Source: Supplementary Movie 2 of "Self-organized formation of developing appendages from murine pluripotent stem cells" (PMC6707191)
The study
The authors grow mouse embryonic stem cells as floating aggregates (3,000 cells each at the start) and add signalling factors in steps, aiming to make limb bud-like tissue in a dish. BMP4 (10 ng/ml) and Matrigel (4%) are present from day 1 to day 5.

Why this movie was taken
It documents a manual step of the protocol on day 5. The aggregate, in a plastic petri dish, is handled with sharpened tweezers to take off its outer layer, which the authors call an amnion-like membrane; the inner cells are to be kept for further culture. It was filmed live with a digital camera on an Olympus SZX16 stereomicroscope. No fluorescent marker is described for this movie, so the pink and purple tones should not be read as reporters. The cell line is not stated. There is a single panel. Labels in the opening frame mark the "Inner cell aggregate" (circle) and the "Amnion-like membrane" (arrow). No clock or scale bar is visible in the first and last frames, and the playback speed is not stated.

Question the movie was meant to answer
How do the outer layer and the inner aggregate behave when handled with tweezers, and what state is each in afterwards?

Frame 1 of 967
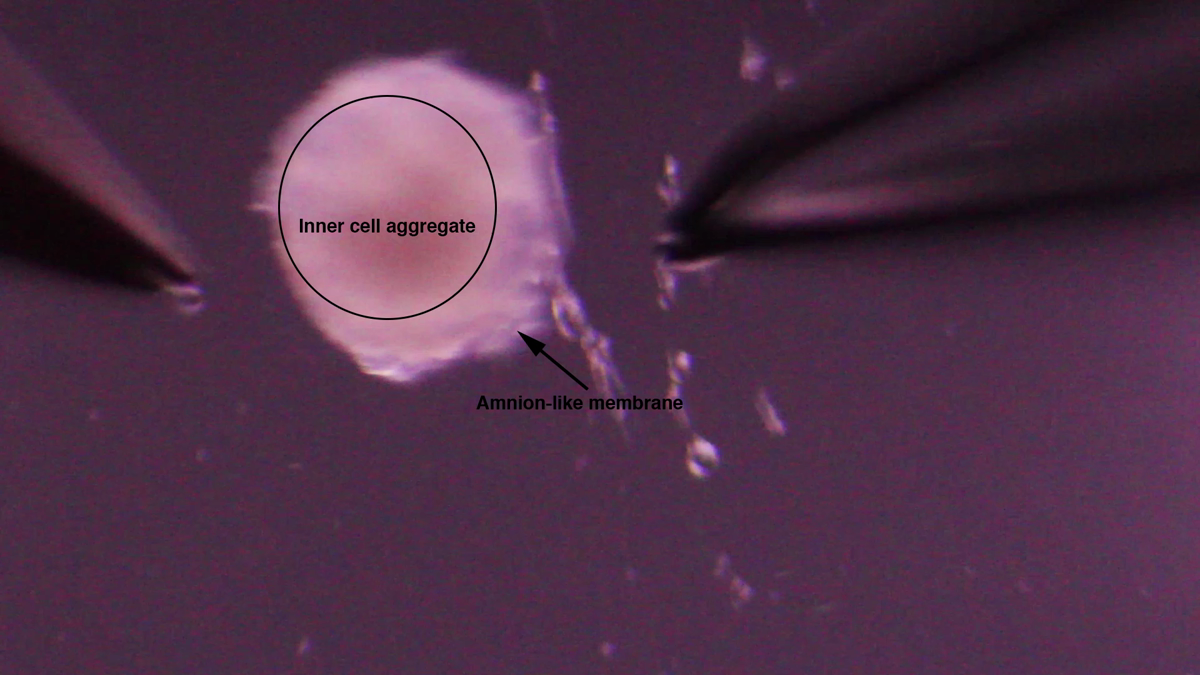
By day 5, this floating ball of mouse embryonic stem cell descendants has two compartments: a compact inner mass and an enclosing layer the authors call amnion-like. Pluripotent cells hold together through E-cadherin. In other work BMP4 drives epiblast-like cells toward mesoderm and amnion, and laminin and collagen IV in Matrigel help outer cells polarise. In the embryo, amnion is a squamous bilayer with a central basement membrane, and its embryo-facing ectoderm does not stick to the surface ectoderm beneath it (PMC9574641). A layer like that should peel easily, but nothing here marks cell identity.

The tweezers will test this: does the layer hold to itself more strongly than to the core, and does the core stay cohesive without it?

At this moment the aggregate is whole, with the tweezers poised on either side. The core contains an off-centre, denser-looking region, and the paler periphery is ragged. No cleft shows in this view. However, the paper's time-lapse of another intact aggregate (Supplementary Movie 1) shows uneven translucent spaces opening between a thin outer layer and the core by day 5, so probably the two touch here only in places. The strands alongside could be shed cells, matrix or scratches in the dish; they are not evidence of tearing.

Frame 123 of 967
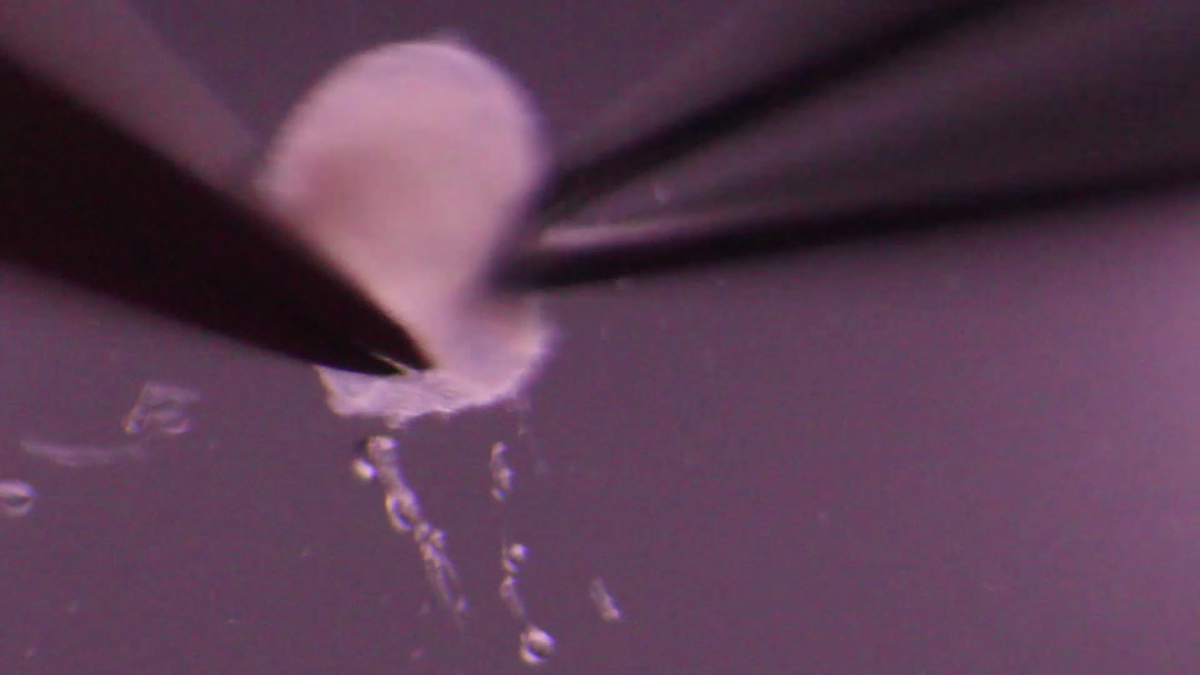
The outer layer now bends and wrinkles under the tweezers while the bulk of the tissue stays together: two regions with different stiffness, still joined. The tips touch opposite flanks first, and the aggregate shifts or rolls, carrying its dense region toward one side. A translucent patch then shows near the lower edge, perhaps thin membrane over a fluid space, though a local thinning or dent would look similar. As one tip presses across the lower pole, the tissue narrows between the tools, leaving a rounded dome above and a thin, crinkled skirt below.

A skirt that folds without crumbling suggests cells linked laterally, as in an epithelium, probably with matrix support. The dome keeps its curve, as expected of cohesive tissue, although blur hides its surface. I see no clear tear or freed core, so layer-to-core adhesion remains untested.

The strands keep their spacing while the aggregate moves past them, so they are probably scratches or material on the dish, not tissue tethers.

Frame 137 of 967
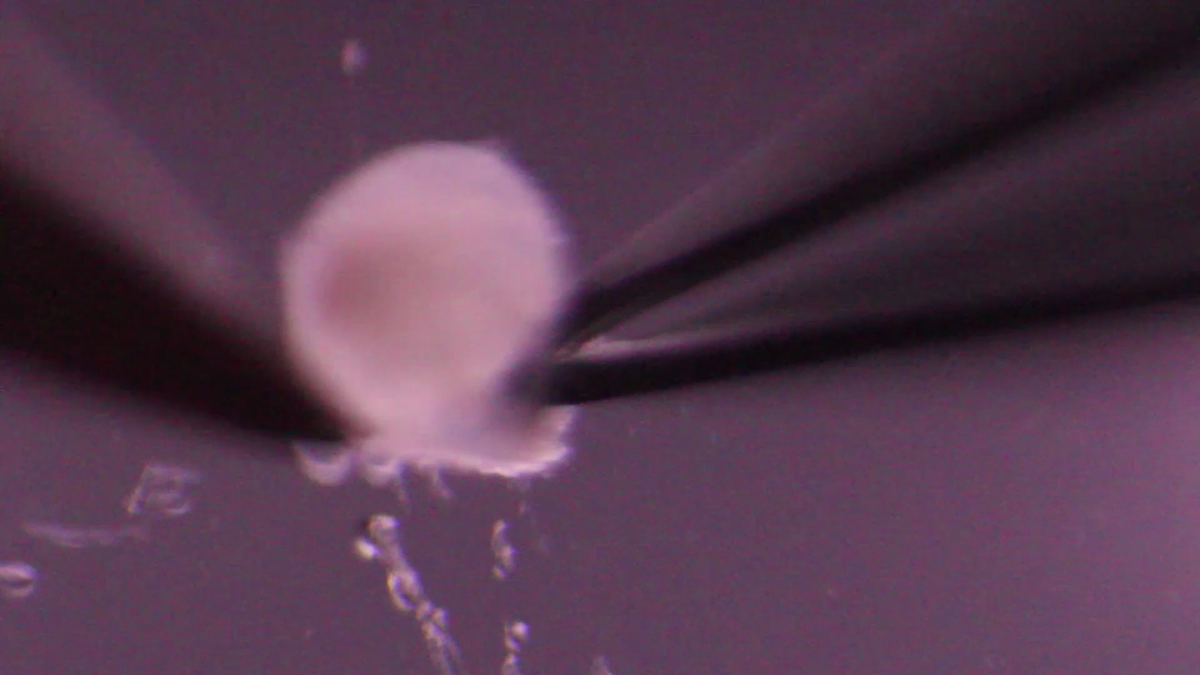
The inner region withstands a hard pinch and keeps its rounded form, while the thin skirt stays crumpled and attached. The tips first close on the waist, narrowing the dome almost to a point above the skirt. As the tip covering the lower flank draws back, the waist looks broad again and the dome is nearly circular, with its dense region back in view inside a paler rim. Some of this rounding is simply tissue being uncovered, but any true recovery within so few frames would be passive: tissue held by cell-cell adhesion and cortical actomyosin springs back elastically, whereas cell rearrangement usually takes minutes or longer.

The skirt bunches against the lower pole, and fine threads trail from its margin, possibly stretched matrix or shredded membrane. The small loops emerging beside it could be curled flaps or marks on the dish. No gap opens between dome and skirt, so the pinch has not separated the layers, and the paler rim could be membrane or simply thinner tissue at the edge.

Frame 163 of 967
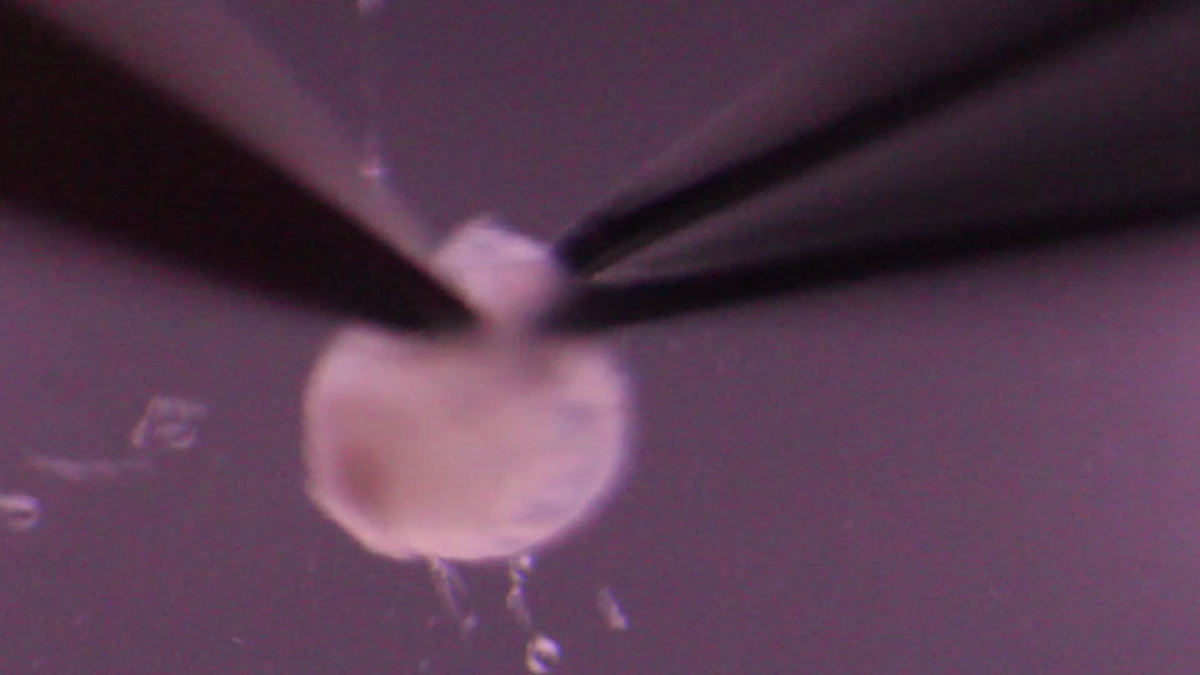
The aggregate yields again at a new site: its upper pole is squeezed into a small cap, while most of the tissue, including the dense region, is driven out below the tips. The moving tip leaves the lower flank, crosses above the dome, dents its pole, then cuts deeply inward until the cap joins the body only through a narrow neck. This rapid flow around the tools is imposed deformation; intact cell-cell junctions and matrix probably keep the displaced tissue in one piece. The pale, creased cap could be outer layer, but may include some inner tissue. The tips hide the neck, so severing cannot be claimed.

The former skirt no longer stands apart but blends into a rounded body with translucent, creased patches on one flank, so the earlier dome-skirt boundary was at least partly made by the tools rather than a true core-layer border. The loops and threads near the skirt stay in register with the dish strands, so they are probably dish marks, not torn membrane.

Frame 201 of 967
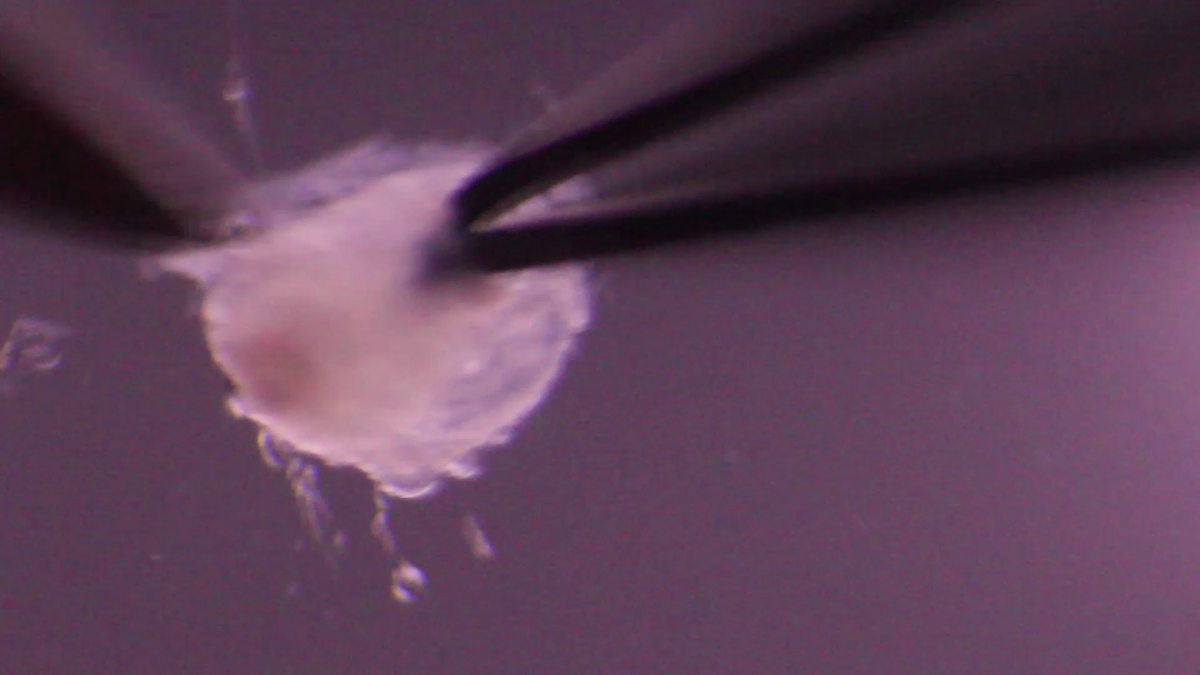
The tissue has been stretched without detaching: the outer region is pulled into a taut, translucent sheet while the denser inner tissue stays joined to it. The pinched cap was not cut off. When one tip withdraws to the flank, the cap and body are broadly continuous through opaque tissue, so the cap probably included inner cells as well as envelope. The neck re-forms when the tips close again, then the tips part. One stays sunk in the tissue while the other draws the shoulder out to a point, with a thin, wrinkled veil along the upper margin.

A sheet that carries this tension without breaking up suggests lateral junctions, probably supported by matrix, sharing the load between cells. The creased flank and newly scalloped lower edge fit a loosened or buckled envelope, though surface damage would look similar. No cleft shows the core coming free.

The strands shift together, separately from the aggregate, which strengthens the reading that they are dish marks.

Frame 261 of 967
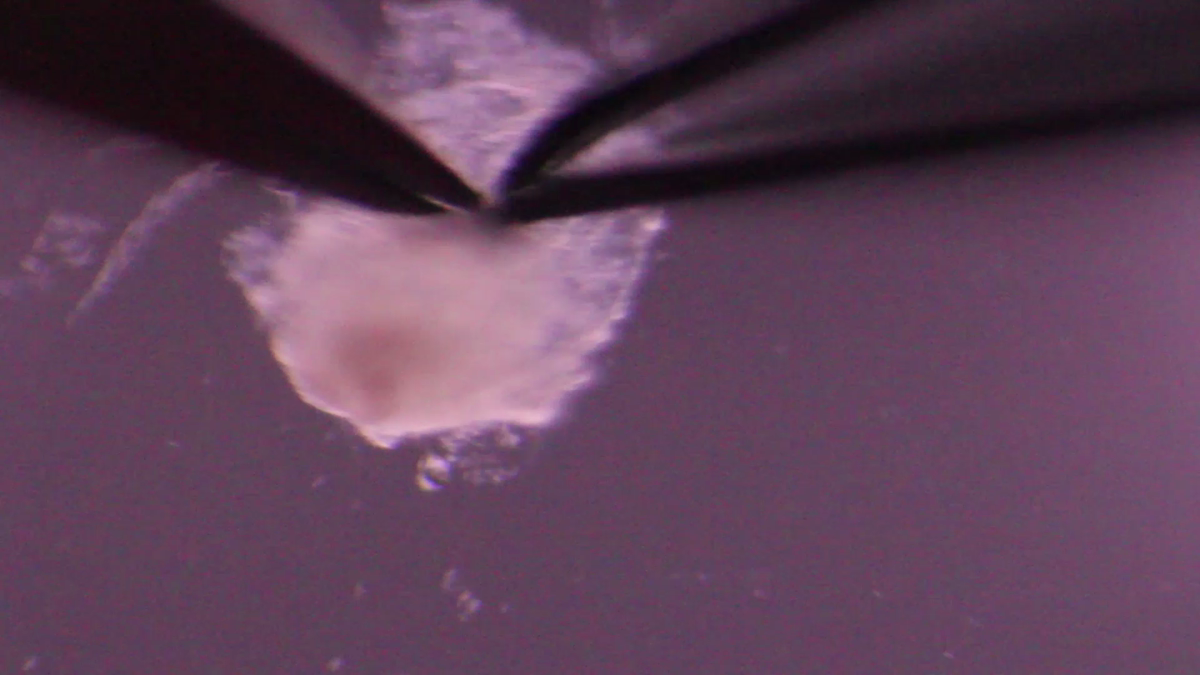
The outer layer is now being partly peeled from the inner mass as a coherent sheet. A translucent, wrinkled flap emerges above the upper pole and lengthens over repeated grips and pulls. When one tip is drawn away, the flap and one flank stretch toward it as a continuous veil, while the opaque body with its dense region stays behind and largely keeps its form. This fits an envelope whose lateral junctions, probably with adherent matrix, hold better than its attachment to the inner cells. Some lengthening, however, may be unfolding of crumpled membrane rather than new detachment.

Removal is incomplete: thin, ragged membrane still fringes both shoulders, and flap and body were continuous just before the tips closed over the junction again. The flap looks free of thick tissue, so the core seems mostly spared, though a few inner cells could go with it.

New streaks appear beside the shoulder where the tip passed; the persisting one moves with the dish marks, so it is probably a scratch or smeared residue, not a tether.

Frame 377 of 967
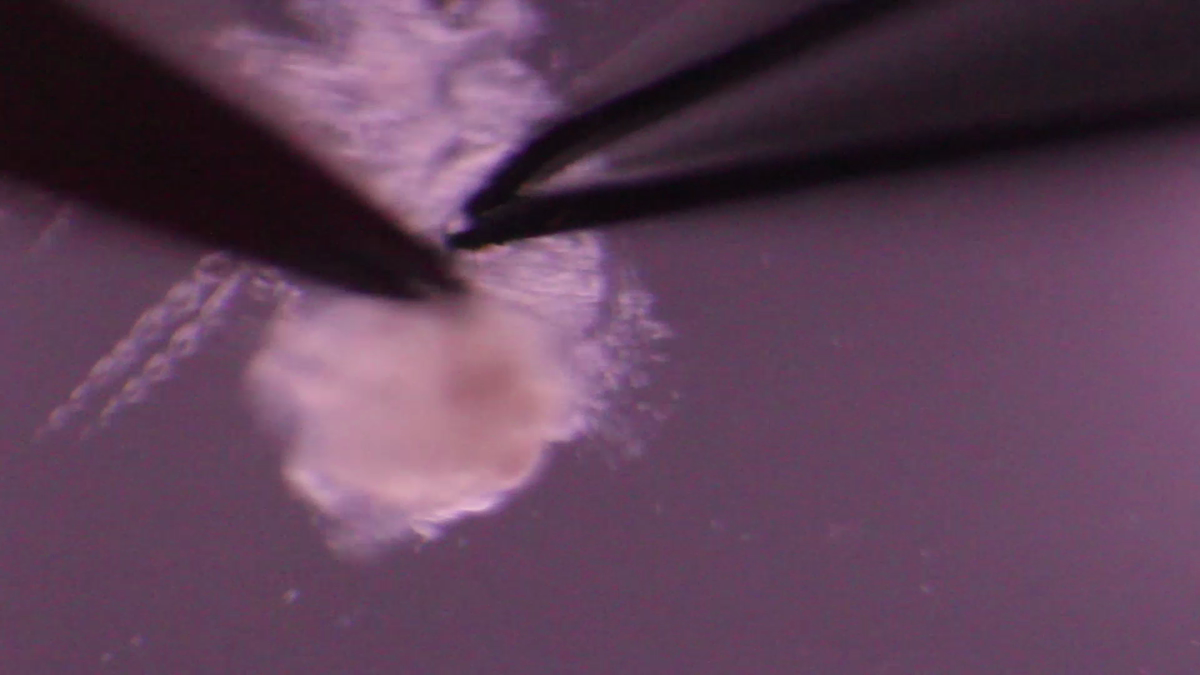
The outer layer is being unwrapped: the inner mass rolls under the pull as more wrinkled sheet gathers above it. The dense region travels from the lower flank, across the lower pole and up the opposite side toward the tips. It stays one compact patch, so the body seems to be turning more than being reshaped, and each regrip brings fresh surface into reach. A sheet pulled along its surface would turn the core this way if it peels near the grip but still adheres elsewhere.

Thin strands appear beside the flap where a tip sweeps sideways, but many hold the same place among the streaks on the dish when next exposed. They are therefore probably scratches cut by the tool, and fraying of the sheet is not established; its bulk stays continuous. With a tip lifted aside, a curved boundary shows between creased membrane and opaque core, but no gap. A veil still joins them along the shoulder, and translucent tissue fringes the lower pole.

The exposed body looks more compact, though its tilt could contribute. The granular patch beside it roughly follows the dish marks, so it is probably residue or scratches.

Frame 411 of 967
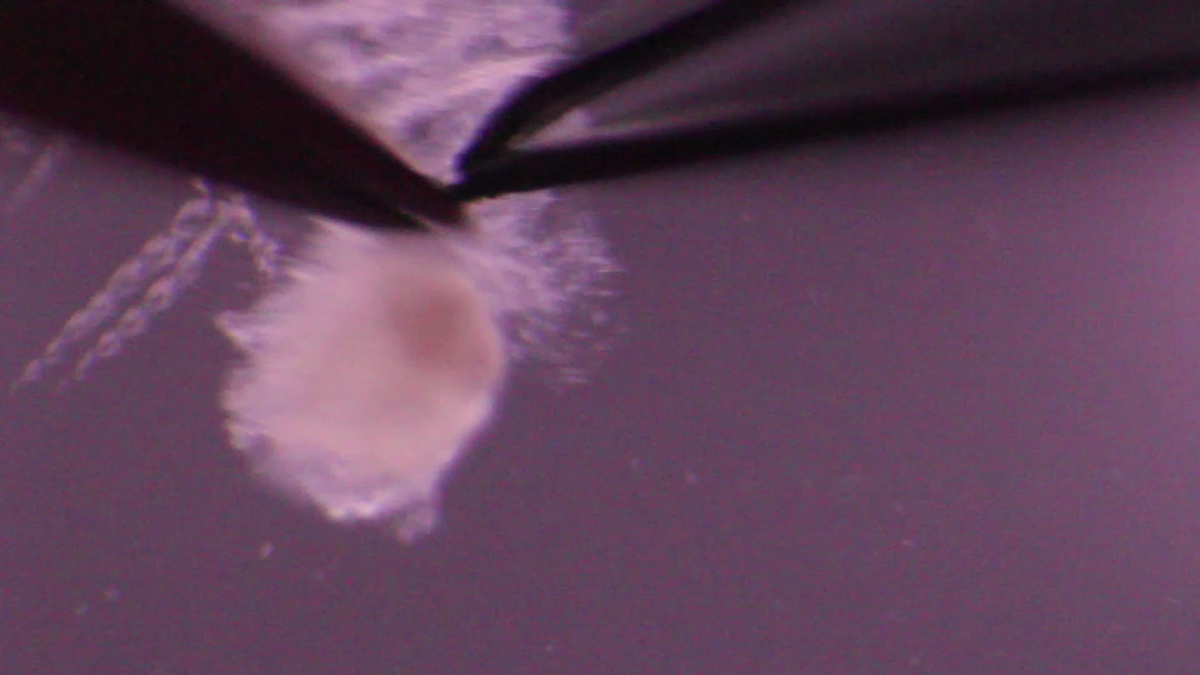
The outer layer is now coming away from one flank of the inner mass. A frayed veil ran down beside the dense region; after the lifted tip takes a new grip on the shoulder and draws back toward the other, this flank shows a smooth, rounded edge, with a wedge of clear background between it and the veil's loose lower part. This fits peeling along a weak layer-to-core interface, although the core also turns slightly as the tip lifts, which could open part of the wedge by changing the view.

The core remains joined at the grip: it is hauled along behind the tips and tapers toward them, so some adhesion, or pinched inner tissue, still carries load. Elsewhere a shaggy fringe, a small tag at the lower pole and a spike on the far flank are probably leftover membrane or matrix.

The granular patch shifts farther than the dish marks and more nearly with the tissue, so I now read it as probably frayed membrane with matrix, not dish residue.

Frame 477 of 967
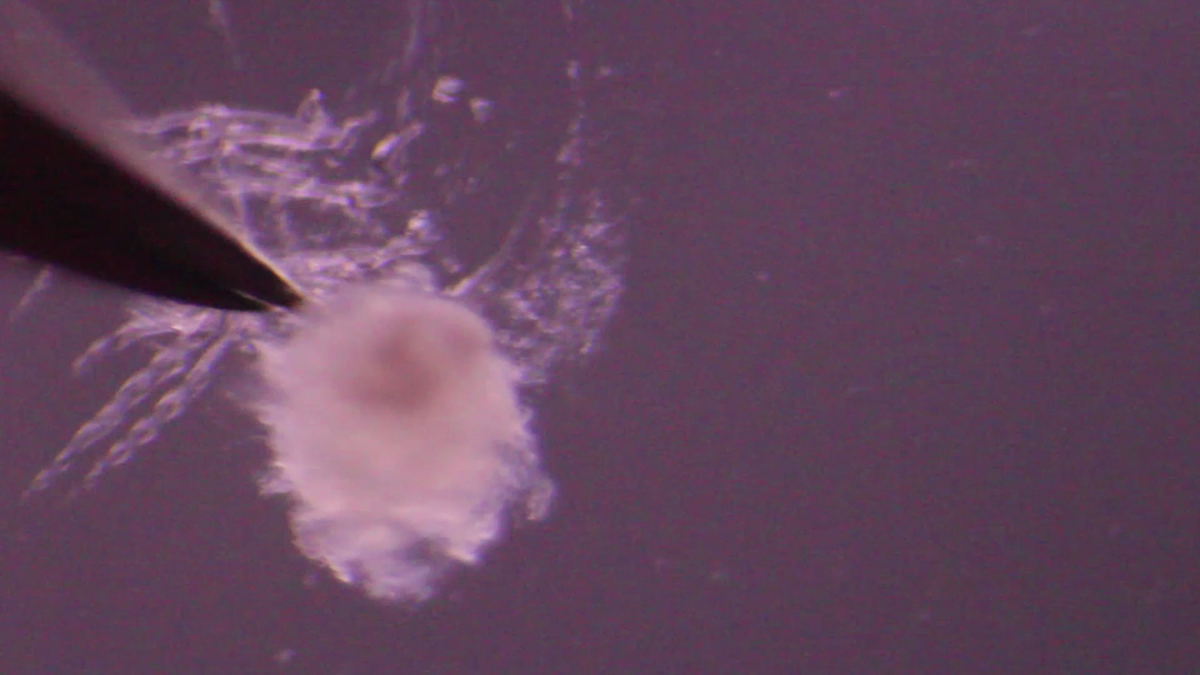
The envelope now comes off the inner mass as one coherent sheet. Early in the interval a tip repeatedly crosses the shoulder and the core mostly just shifts and turns. Then one tip holds at the shoulder while the other grips the wrinkled flap and is drawn sharply outward. Within about sixteen frames the flap lifts clear of the upper pole, trails after that tip with a continuous, lobed margin, and is dragged out of view. A sheet that survives this pull whole fits cells held by lateral junctions, probably with matrix, that outlast their bond to the core. The upper pole is left smooth and rounded with its dense region intact, so the interface probably gave way without tearing deep tissue.

The net of strands uncovered behind the sheet does not move with it but stays with the dish streaks, so it is probably scratches or residue, not torn envelope.

Removal is incomplete: shaggy tissue still covers the lower pole and a tag hangs from one flank. The granular patch beside the core does not follow the dish marks closely at first, so it could be loose membrane or matrix.

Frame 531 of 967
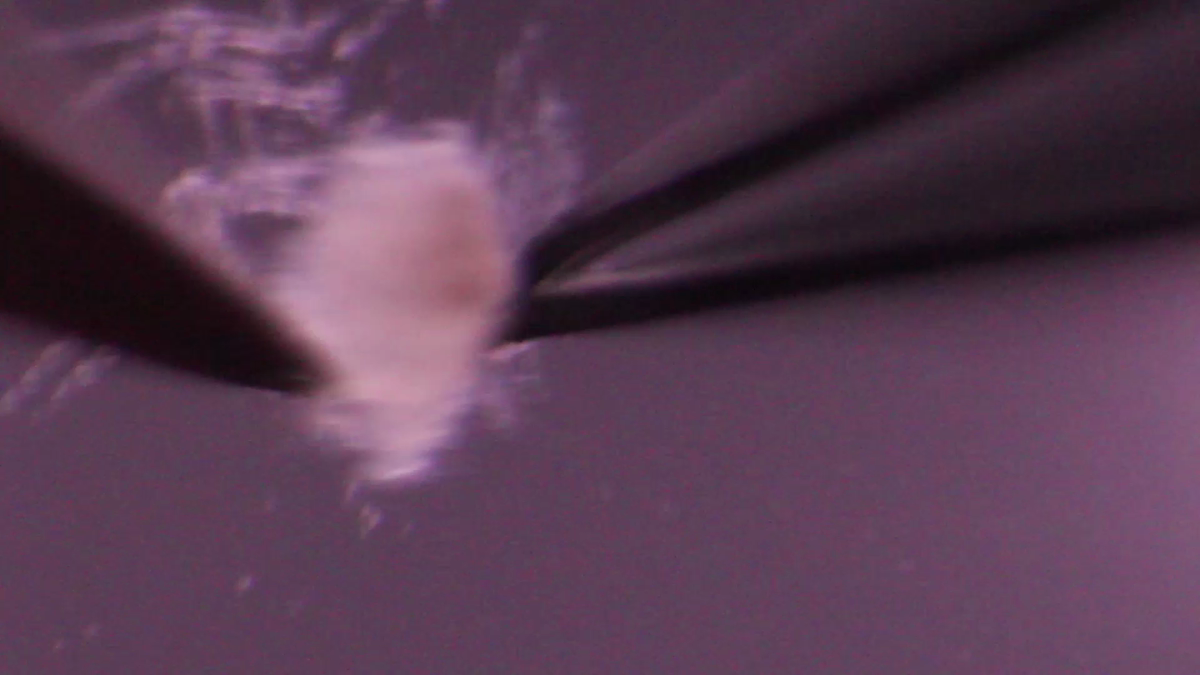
The inner mass rolls and narrows under a new squeeze while staying in one piece, although most of its upper envelope is gone. The tip that took the sheet away returns without it. The other tip moves from the upper pole to the lower flank, and as the two close the dense region swings from the upper pole to the flank beside the incoming tip. The patch stays compact, so this is mostly turning plus passive deformation, with cell-cell adhesion probably keeping the core together.

The leftover shaggy tissue is squeezed into a tapered skirt below the tips. It remains attached, so the grip is probably set for peeling the lower pole, but no new sheet comes free. A small fragment below could be shed membrane or matrix.

The ladder-like strands above hold their pattern and shift with the dish while the core turns, which supports reading them as scratches or stuck material. The granular patch also stays behind with the dish, so it is not clearly attached to the core and its identity is uncertain.

